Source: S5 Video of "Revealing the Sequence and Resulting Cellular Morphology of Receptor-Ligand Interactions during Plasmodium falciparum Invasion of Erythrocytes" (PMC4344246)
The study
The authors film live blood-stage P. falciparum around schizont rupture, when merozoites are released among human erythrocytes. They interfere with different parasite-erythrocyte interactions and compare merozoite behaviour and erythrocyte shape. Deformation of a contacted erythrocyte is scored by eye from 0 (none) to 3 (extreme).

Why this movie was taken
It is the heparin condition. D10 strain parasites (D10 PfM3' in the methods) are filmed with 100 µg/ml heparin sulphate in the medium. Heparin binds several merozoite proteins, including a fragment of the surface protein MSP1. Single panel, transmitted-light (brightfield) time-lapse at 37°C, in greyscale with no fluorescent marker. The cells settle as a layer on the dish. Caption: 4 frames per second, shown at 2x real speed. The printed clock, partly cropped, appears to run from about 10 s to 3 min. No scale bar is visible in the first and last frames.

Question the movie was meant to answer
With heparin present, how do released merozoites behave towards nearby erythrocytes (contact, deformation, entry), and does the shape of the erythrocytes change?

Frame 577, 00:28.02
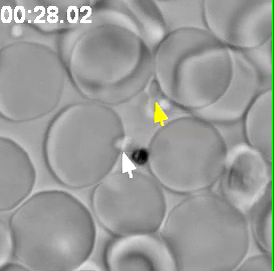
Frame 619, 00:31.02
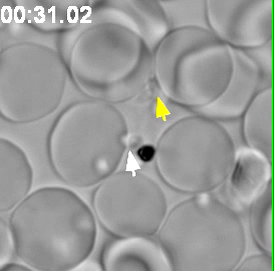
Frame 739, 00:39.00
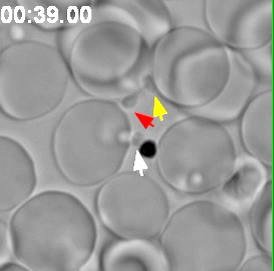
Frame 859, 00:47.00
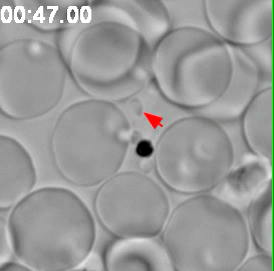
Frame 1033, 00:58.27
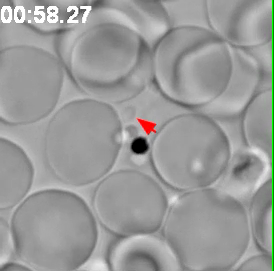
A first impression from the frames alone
Long merozoite contacts occur in crevices and next to siblings; contacts on open erythrocyte faces are short. Seen: the longest-lasting bodies sit in the upper cleft (a bright body over the upper erythrocyte's lower edge from about 38 s to 2:05, and a dark one until about 2:39), at the left erythrocyte's shoulder, or against the residual body. Bodies over a single erythrocyte's face are usually gone or displaced within seconds to about 20 s, and leave no pit. Inference: under heparin, persistence may come largely from steric trapping or from touching several surfaces at once, not from specific attachment to one erythrocyte. This would weaken the summary's reading that attachment survives while deformation is lost.

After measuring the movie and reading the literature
Under heparin, two lasting contacts sit in crevices
In one film of malaria merozoites with heparin, the two parasites that could be followed for more than a minute sat in a gap or at a cell edge beside other parasite material, while five followed over open red-cell faces kept sliding, but whether trapping or real sticking holds them is untested.

What is missing comes first. No bead control, pull test or second heparin film exists here, and automatic detection failed to give a trustworthy dwell time for every body. The cause of the pattern is therefore untested.

Heparin stops malaria merozoites from denting and entering red cells. The source paper adds that treated merozoites keep contact for extended periods and infers that another molecule makes first attachment. The first reader noticed that lasting contacts lie in crevices.

For the bodies I could follow, that holds. Two of two bodies tracked for over a minute sit in the upper cleft or at the left cell's shoulder beside parasite material, and wander little (MSD 4-5 px² at 1 s). Of five bodies followed over open faces, four of four with a 1 s value slide more (14-87 px²). Only one was timed from entry to exit, about 20 s. Longer automatic face tracks, up to 76 s, were neither confirmed nor excluded.

Is the persistence attachment to an erythrocyte? I compared body and cell movements. The shoulder body moves with the residual body (correlations 0.49 and 0.47 over 5 s), more than with the left erythrocyte, which fits contact with parasite remnants. Three results limit this. The shoulder body also follows the left cell in one direction over 1 s. The left-cell outline fit was unstable. The cleft body nearly reached significance with the upper cell in one direction, and it shares some motion with the residual body, so part of the coupling may be common image motion. Because the residual body is coupled to a merozoite, it cannot serve as an inert reference.

Other films limit the idea. With cytochalasin D (S8), two of two tracked bodies stay on undented open faces for 123 s and 78 s, so open faces can hold merozoites. In S6, bodies lie still in open gaps away from erythrocytes, so dish adhesion is possible. Neither is a matched heparin control.

The paper scores 19 heparin interactions from 13 ruptures without sorting by site. The body it labels 'Remains attached' in this film lies in the cleft. The nearest opened work pulls merozoites from erythrocytes with optical tweezers, finds MSP1 dispensable for attachment and cautions about heparin's breadth. I found no report of the crevice pattern.

Judgement: a real but small-sample pattern in one film. Trapping or multi-surface contact is plausible, true weak adhesion is not excluded, and the paper's conclusion is questioned only for this example, not overturned.

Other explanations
1. True weak adhesion to an erythrocyte, as the paper says. About 30%. For: lasting side contacts; 1 s coupling of the shoulder body to the left cell in x; near-threshold coupling of the cleft body to the upper cell. Against: 4 of 4 face bodies slide.
2. Adhesion to the dish. About 15%. For: in S6 several dark bodies lie almost still in open gaps touching no erythrocyte. Against: S6 has no heparin and another line; dish contact in S5 is not visible.
3. Observer or focus artefact: bodies on faces leave focus and seem to go. About 10%. Lateral sliding at good contrast is seen, but the underside of cells is poorly seen and unconfirmed long face tracks remain.
A general geometric rule (open faces never hold) is contradicted: in S8 (cytochalasin D) 2 of 2 bodies stay on open faces for 123 s and 78 s, MSD 5.9-9.1 px² at 1 s once settled, cell drift included; one had 32 px² before settling. That drug permits ligand binding and junctions, so S8 is a contrast, not a matched control.

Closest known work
Nearest opened: PMC11449297 (passages read): merozoites placed between two erythrocytes with optical tweezers and pulled; 19% and 31% attached in two wild-type lines; MSP1 deletion unchanged; authors warn heparin may act more broadly. Same: asks whether contact is adhesion, and casts doubt on the MSP1 reading. Differs: no heparin dwell by site in the passages read.
PMC4344246 (source, opened): extended contact under heparin, no site analysis.
PMC7269671 (opened, no matching passage; abstract only): model of parasite adhesion.
PMC5612957 (abstract only): heparin traps merozoites inside the cell at egress, a different trapping.
Left as new: only the site pattern in this one film and the shoulder body's coupling to the residual body. Five searches found no such report.

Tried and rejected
Low-threshold blob linking, about 100 false peaks per frame. Face-masked linking, contaminated by rims. First co-motion script crashed; rerun by image correlation (left-cell range 15 px, close to the search limit) and by edge fitting (left-cell fit unstable). So the cell arm is weak, while the body-to-residual-body arm uses clear tracks. The upper-cleft body's coupling to the residual body at 3-5 s in y only (0.44, 0.39) is unexplained and may be shared image motion; this also weakens the shoulder result in y. Using the residual body as an inert control was dropped. The general rule about open faces was rejected by S8.

